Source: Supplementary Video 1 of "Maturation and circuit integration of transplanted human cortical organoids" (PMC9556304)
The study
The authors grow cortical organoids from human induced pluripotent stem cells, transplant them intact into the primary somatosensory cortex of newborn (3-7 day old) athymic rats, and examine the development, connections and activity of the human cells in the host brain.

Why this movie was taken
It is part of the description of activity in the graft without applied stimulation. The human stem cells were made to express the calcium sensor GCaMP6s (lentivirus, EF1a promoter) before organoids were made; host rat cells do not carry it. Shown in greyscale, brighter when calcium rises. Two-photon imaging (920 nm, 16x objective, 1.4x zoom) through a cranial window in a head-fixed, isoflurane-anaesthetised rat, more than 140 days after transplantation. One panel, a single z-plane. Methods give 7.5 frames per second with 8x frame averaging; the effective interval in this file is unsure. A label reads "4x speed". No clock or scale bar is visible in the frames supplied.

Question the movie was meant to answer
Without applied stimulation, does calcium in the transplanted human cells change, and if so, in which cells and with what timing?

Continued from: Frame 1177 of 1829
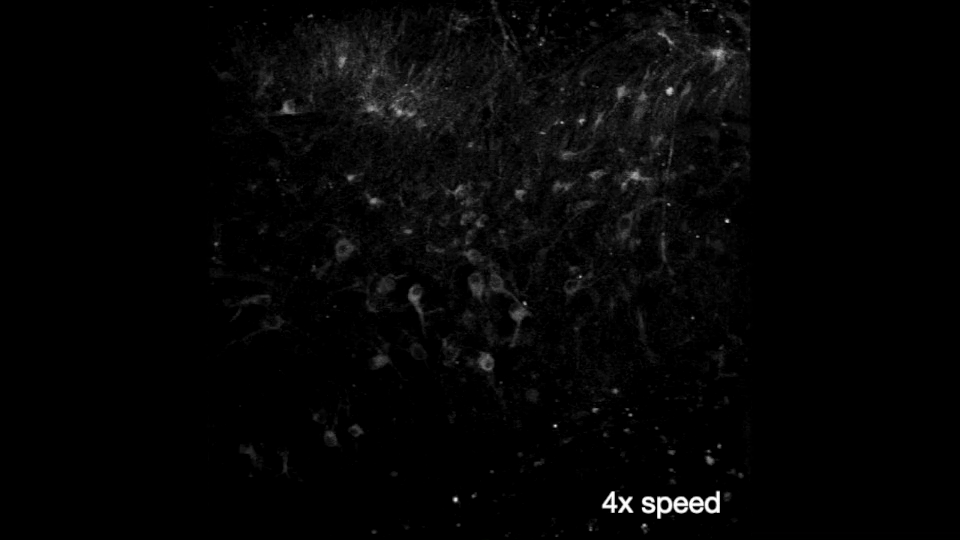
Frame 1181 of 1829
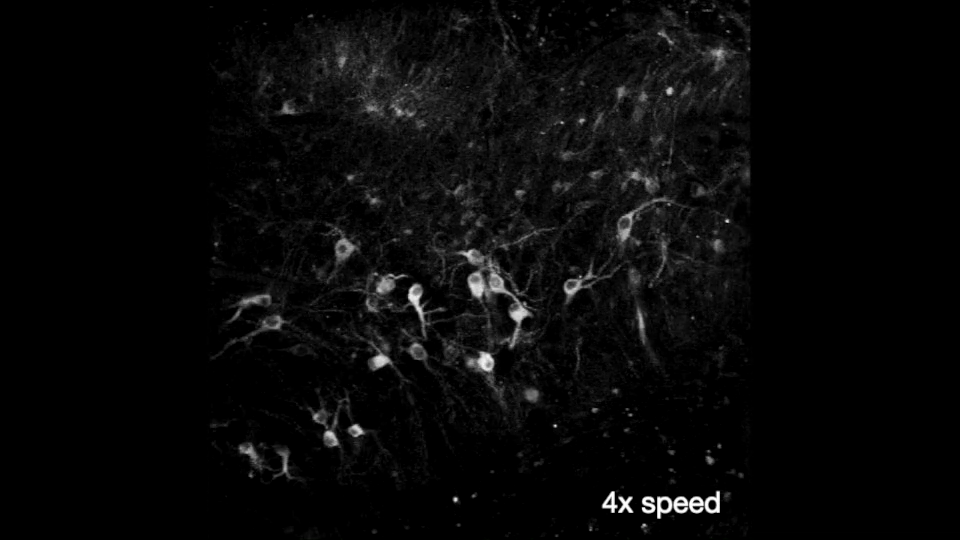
The human network fires an eighteenth shared burst, so the slight rise at frame 1177 was its onset. Within about three frames, calcium climbs steeply in the central, lower, left-edge and right-hand neurons and fills their long branches. So fast a rise across widely spaced cells fits near-synchronous firing driven by recurrent synapses or shared input, not a slowly travelling wave.

The somata are already brighter than the moderate level noted for the seventeenth burst, although both bursts followed gaps of roughly 50 frames. Rest time alone therefore does not set burst size. The small seventeenth burst may have left synapses and excitability less depleted, allowing a stronger discharge now.

Recruitment stays selective. A soma beside the brightest lower central neuron emerges, but many small cells above the burst group do not brighten, and the upper-left bushy fan is essentially unchanged. Those cells are probably glia or neurons weakly coupled to this group, and the fan's indifference again fits astrocyte-like signalling.

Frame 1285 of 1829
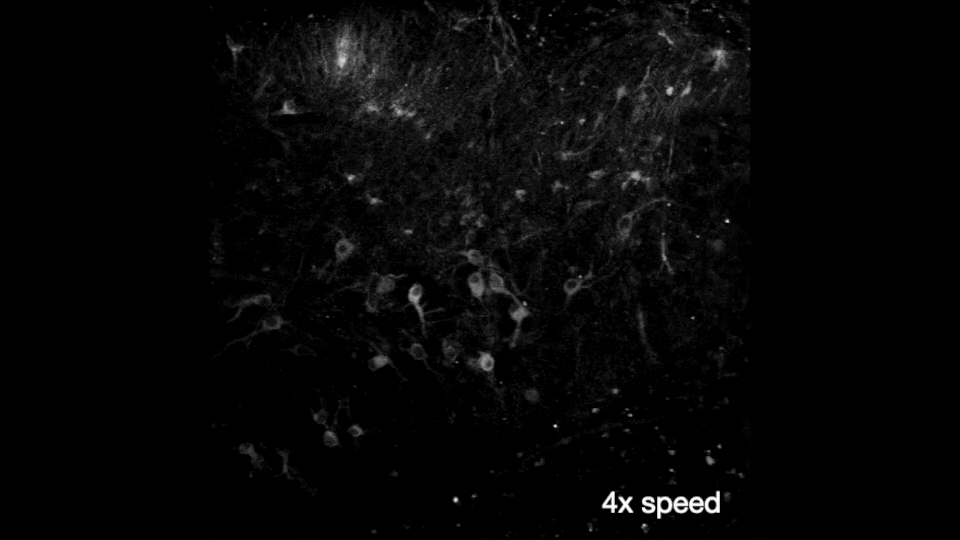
The human network clears its eighteenth burst, rests, and fires a nineteenth, with a weaker return beginning soon after. Somatic calcium falls steadily from frame 1198 to 1233, then the central, left-edge, lower and right-hand cells and long branches are bright at 1250. By 1268 the fine dendrites are dark again. At 1285 the left-edge cells, the right-hand neuron's arching dendrite and other branches reappear faintly, before the somata have fully cleared. This is probably another onset or a small burst, so a long silence is not required between discharges.

A small soma left of the brightest lower central neuron joins strongly at 1250 but was faint at 1181, although that earlier burst was still rising.

Probable glia keep slower time: in the upper left, signal concentrates around one elongated spot with radiating fibres by 1285, while a star-shaped cell in the nearby corner emerges during the 1233 silence and persists through the burst. The long upper-right process also stays lit between bursts, now down to a forked end.

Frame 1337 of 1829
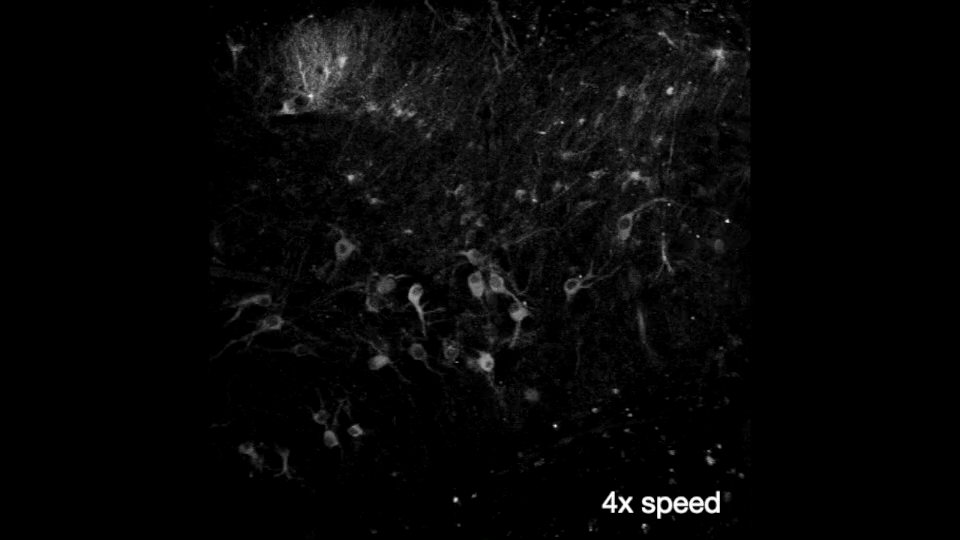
The human network turns its weak return at frame 1285 into a strong twentieth burst, clears it, and starts a twenty-first. The faint branches at 1285 were therefore the onset of a full discharge, not a small burst. By 1294 the group's somata and long dendrites are intensely bright, although the nineteenth burst had not fully cleared. Residual calcium and a short rest evidently do not prevent strong recruitment. Most fine branches are dark by 1302, and the somata drain through 1328 before cells and branches rise together at 1337, roughly 50 frames after the previous onset.

At 1294 the right-hand soma at the upper end of the long descending process brightens along with it, as in earlier bursts, supporting the process's identity as that neuron's dendrite.

In the upper left, the elongated spot nears its maximum at about 1293–1297 and stays bright, and from about 1309 an adjoining cell joins it, its fibres fanning out to a maximum near 1321–1325 that persists through the silence. Activity thus extends to a neighbour rather than leaving the first cell. Calcium may be spreading between neighbouring astrocytes, or these cells may activate separately.

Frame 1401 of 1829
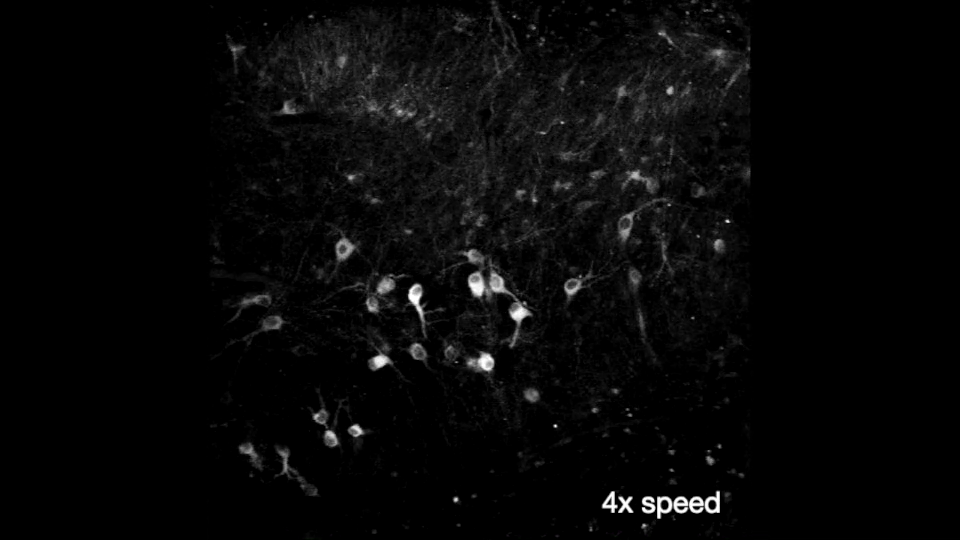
The human network completes its twenty-first shared burst and fires a twenty-second, roughly 50 frames later. Frame 1337 caught the rise: somatic calcium is much higher at 1348, falls steeply by 1358 and keeps draining through 1380. A small rise across the group at 1390 precedes bright somata at 1401, again fitting recurrent or shared excitation that recruits these cells within about ten frames. The drop-shaped neuron left of the central column retains more calcium than most through the silence; its half-decay is about 15 frames, against 10–13 in its neighbours and about 6 at the left edge, perhaps because it fires longer, buffers more calcium or clears it more slowly. The spindle-shaped neuron, by contrast, hardly joins these bursts.

Recruitment still varies at the edges. A small soma at the lower left, beside a branched cell, emerges at 1401 but was absent at 1348; the rounded cells above the right-hand neurons join both bursts alike.

The upper-left fan fades gradually through 1348 and is largely gone by 1401, unaffected by either burst's timing. Meanwhile, a fibre beside the star-shaped upper-right cell strengthens from about 1380 as that cell dims slightly by 1401. Such slow, local changes continue to suggest astrocyte signalling, without proving cell identity.

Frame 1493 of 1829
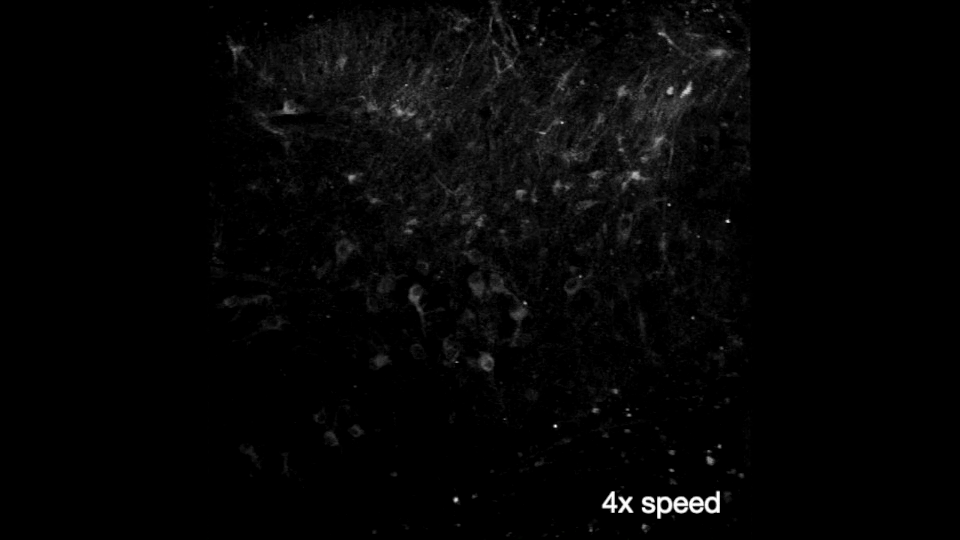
The human network clears its twenty-second burst and then falls silent, with about 104 frames between onsets, twice the preceding interval and the longest so far. Somatic calcium drops sharply by frame 1416, drains to a low level by 1447–1462, and shows no clear group-wide ramp through 1478. A modest shared rise at 1493, from the lower-left cells to the central neurons and the right-hand descending dendrite, probably marks the next onset. The return of long intervals shows that the rhythm is still irregular. Weaker shared drive or slower recovery of excitability could delay recruitment.

Other cells become active during this silence. In the upper left, curved fibres extend beside a dark slit from 1432, are strongest around 1462–1478, and retreat by 1493. In the upper right, a broad spray of fine fibres strengthens from 1447. These slow, local signals do not need ongoing bursts, again fitting astrocytes. If the slit is an unlabelled vessel, the fibres could be perivascular glial processes, but that is a guess.

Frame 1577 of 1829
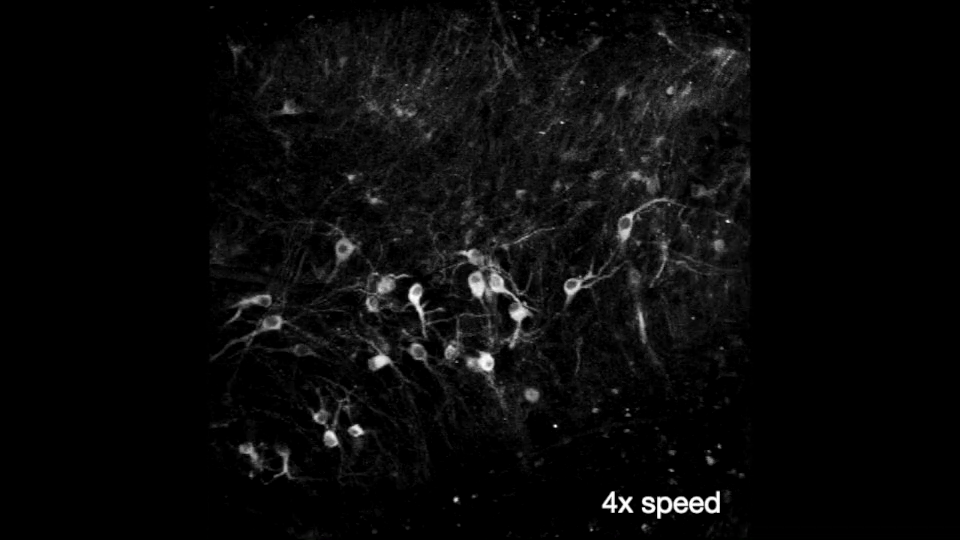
The human network breaks its long silence with a twenty-third shared burst, then fires a twenty-fourth about 80 frames later, so the rhythm stays slow. The modest rise at frame 1493 was probably the onset: by 1507 somata are intensely bright and long dendrites are lit. By 1521 the fine branches have cleared and somata have fallen steeply. The residue drains through 1563 with no ramp, and the group is bright again at 1577. Slow recovery of excitability or infrequent shared drive could explain such pauses.

An elongated soma at the left and one left of the brightest lower central neuron are stronger at 1577 than at 1507, the second clearly so, while the core and the upper graft keep their positions and most upper spots their brightness. Selective recruitment is therefore more likely than a change of focus.

In the silence, fibres below the upper-left slit strengthen by 1535 and last through 1563, independent of bursting. Below the right-hand neurons, a bushy patch and thin process light with the twenty-third burst but outlast its dendrites, fading only after about 1540. At 1577 a diffuse bushy patch also starts to appear at the left edge, above the left-edge neurons, as the twenty-fourth burst begins.

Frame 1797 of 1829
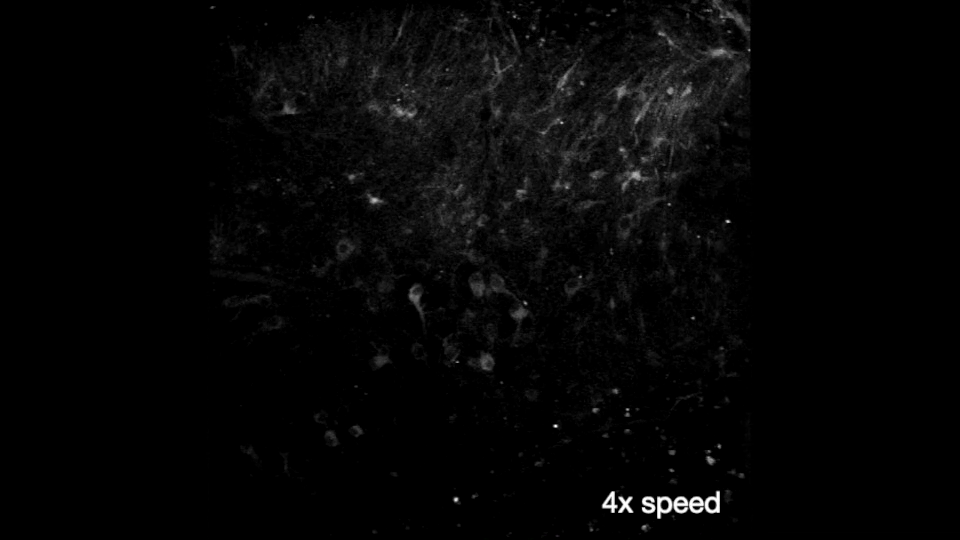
The human network clears its twenty-fourth burst and fires three more full ones, the twenty-fifth to twenty-seventh, peaking near frames 1661, 1709 and 1757. Somata and dendrites are low from 1614 to 1650, giving an 80-frame interval, then the pauses shorten to a steady 48 frames. In the valleys near 1687 and 1733, residual calcium lingers, most clearly in the drop-shaped neuron, because each burst arrives before the slowest cells have fully cleared. By 1797 the somata are dim again. Lighter anaesthesia, stronger shared drive or faster recovery could have quickened the rhythm.

The core recurs every time, but the soma left of the brightest lower central neuron, bright at 1577, is almost silent at 1661 and 1757 and joins only partly at 1709. Recruitment of this cell is selective while its neighbours repeat.

Three diffuse signals run more slowly. The left-edge patch reaches its maximum near 1590 and fades over about 80 frames; a patch at the top left rises from 1593, peaks near 1609 and is gone by about 1685; and a faint bushy patch above the central column grows from about 1605 to 1661, wanes, then returns after 1740. Their local timing fits astrocyte-like signalling, although fine neurites remain possible.

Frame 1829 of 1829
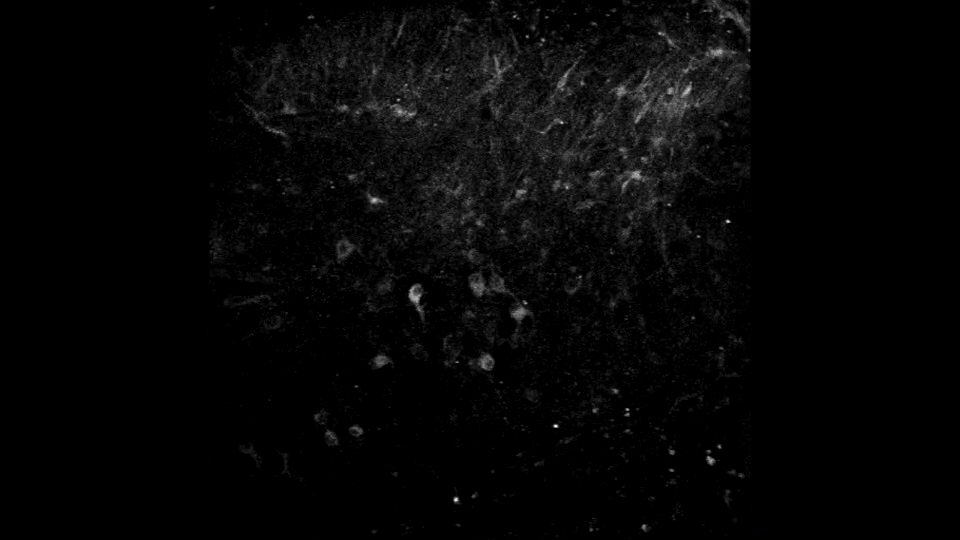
The human network ends the movie with its twenty-eighth shared burst, which keeps the 48-frame interval of the previous two. By frame 1802 calcium has jumped in somata and dendrites from the left-edge cells to the right-hand neurons; it peaks near 1805, and fine branches mostly clear by 1813. The left-edge neurons are dark again by 1825, while about a fifth of the rise remains in the central somata and the drop-shaped neuron is still the brightest at 1829. The small soma left of the brightest lower central neuron stays faint, so the core repeats without this part-time member.

In the upper left, a curved fibre appears at about 1821–1824 and extends farther by 1829, as the burst neurons fall quiet, again fitting a separate, possibly astrocytic signal.

Without applied stimulation, then, a stable core of human neurons repeatedly fires together at irregular intervals, while other human cells follow their own slower timing. Recurrent synapses and shared host input both remain possible drivers; separating them would require blocking or recording each.

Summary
The human neurons in this graft repeatedly fire together without applied stimulation. Firing admits calcium, which GCaMP6s reports; clearance then dims thin dendrites before somata. A stable core, from the left-edge cells through the central and lower neurons to the right-hand neurons, discharged 28 times, from the burst rising at frame 81 to the last, peaking near 1805. Calcium rose within roughly 8–12 frames; half of it cleared in about 6–7 frames in dendrites and left-edge cells and 10–15 in most central and lower somata. Intervals ran from 40 to 104 frames, averaging 64, with the last three at 48. Twenty-five bursts were nearly equal in size; three, at 237, 921 and 1133, reached about half. A few cells joined only some bursts.

Other cells, mainly in the upper graft, had slower, local signals that often spread through bushy fibres and lasted tens to hundreds of frames, as from 1281 to 1401. They are probably astrocytes, but unmarked. Recurrent synapses, shared host input and anaesthesia could all shape the rhythm.

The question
Yes: calcium in the human cells changes without applied stimulation. The movie shows clearly that many neurons rise nearly synchronously: they are bright at 81 and 1001, rising modestly at 497 and 1337, and nearly cleared at 1829. The steep rises at 173–177 and 1177–1181, and the event at 1797–1829, show the timing best. Other cells change separately, including the upper-left fan, bright at 1337 and largely gone by 1401.

Which cell types respond, and in what real time, is answered only partly. Shape suggests neurons and astrocytes. If each file frame were one 7.5-per-second image, intervals would be about 5–14 seconds, but this is unsure. One plane cannot reveal who leads. The cause of the synchrony is not answered: deep isoflurane alone synchronises neurons in mouse barrel cortex (PMC4830828), and in rats its bursts sweep the cortex, typically within 100 milliseconds, with help from the thalamus (PMC7835516). A shared anaesthetic rhythm reaching the graft is therefore a strong alternative to bursting generated within it.

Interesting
Two central neurons hold calcium in different ways. The spindle-shaped neuron at the top of the central column turned on as the second burst faded and stayed bright from about 197 to 269, joined many bursts until about 1081, then hardly responded apart from a modest rise at 1581. The drop-shaped neuron beside the column joined every burst and simply cleared slowly, remaining brightest at 1829. Prolonged firing could explain the first, and strong buffering or longer bursts the second. Targeted patch recording with calcium imaging would separate these.

Slow, bushy signals concentrate in the upper graft and do not need ongoing bursts. This suggests a human astrocyte network, perhaps partly perivascular. I am moderately sure of astrocytes, but the vessel link is a guess. Human-specific astrocyte staining of the imaged cells, plus a vessel dye, would test both.

Burst strength is nearly all-or-none and only weakly related to preceding rest: the three half-sized bursts followed gaps of 52–60 frames that elsewhere preceded full ones, and the burst peaking at 1293 was full despite incomplete clearance. Bright somata approach display saturation, so small differences among full bursts may be hidden. Shared drive may vary. Faster imaging with host recordings, then silencing thalamic input or blocking glutamate receptors within the graft, would help separate host drive from recurrent excitation.

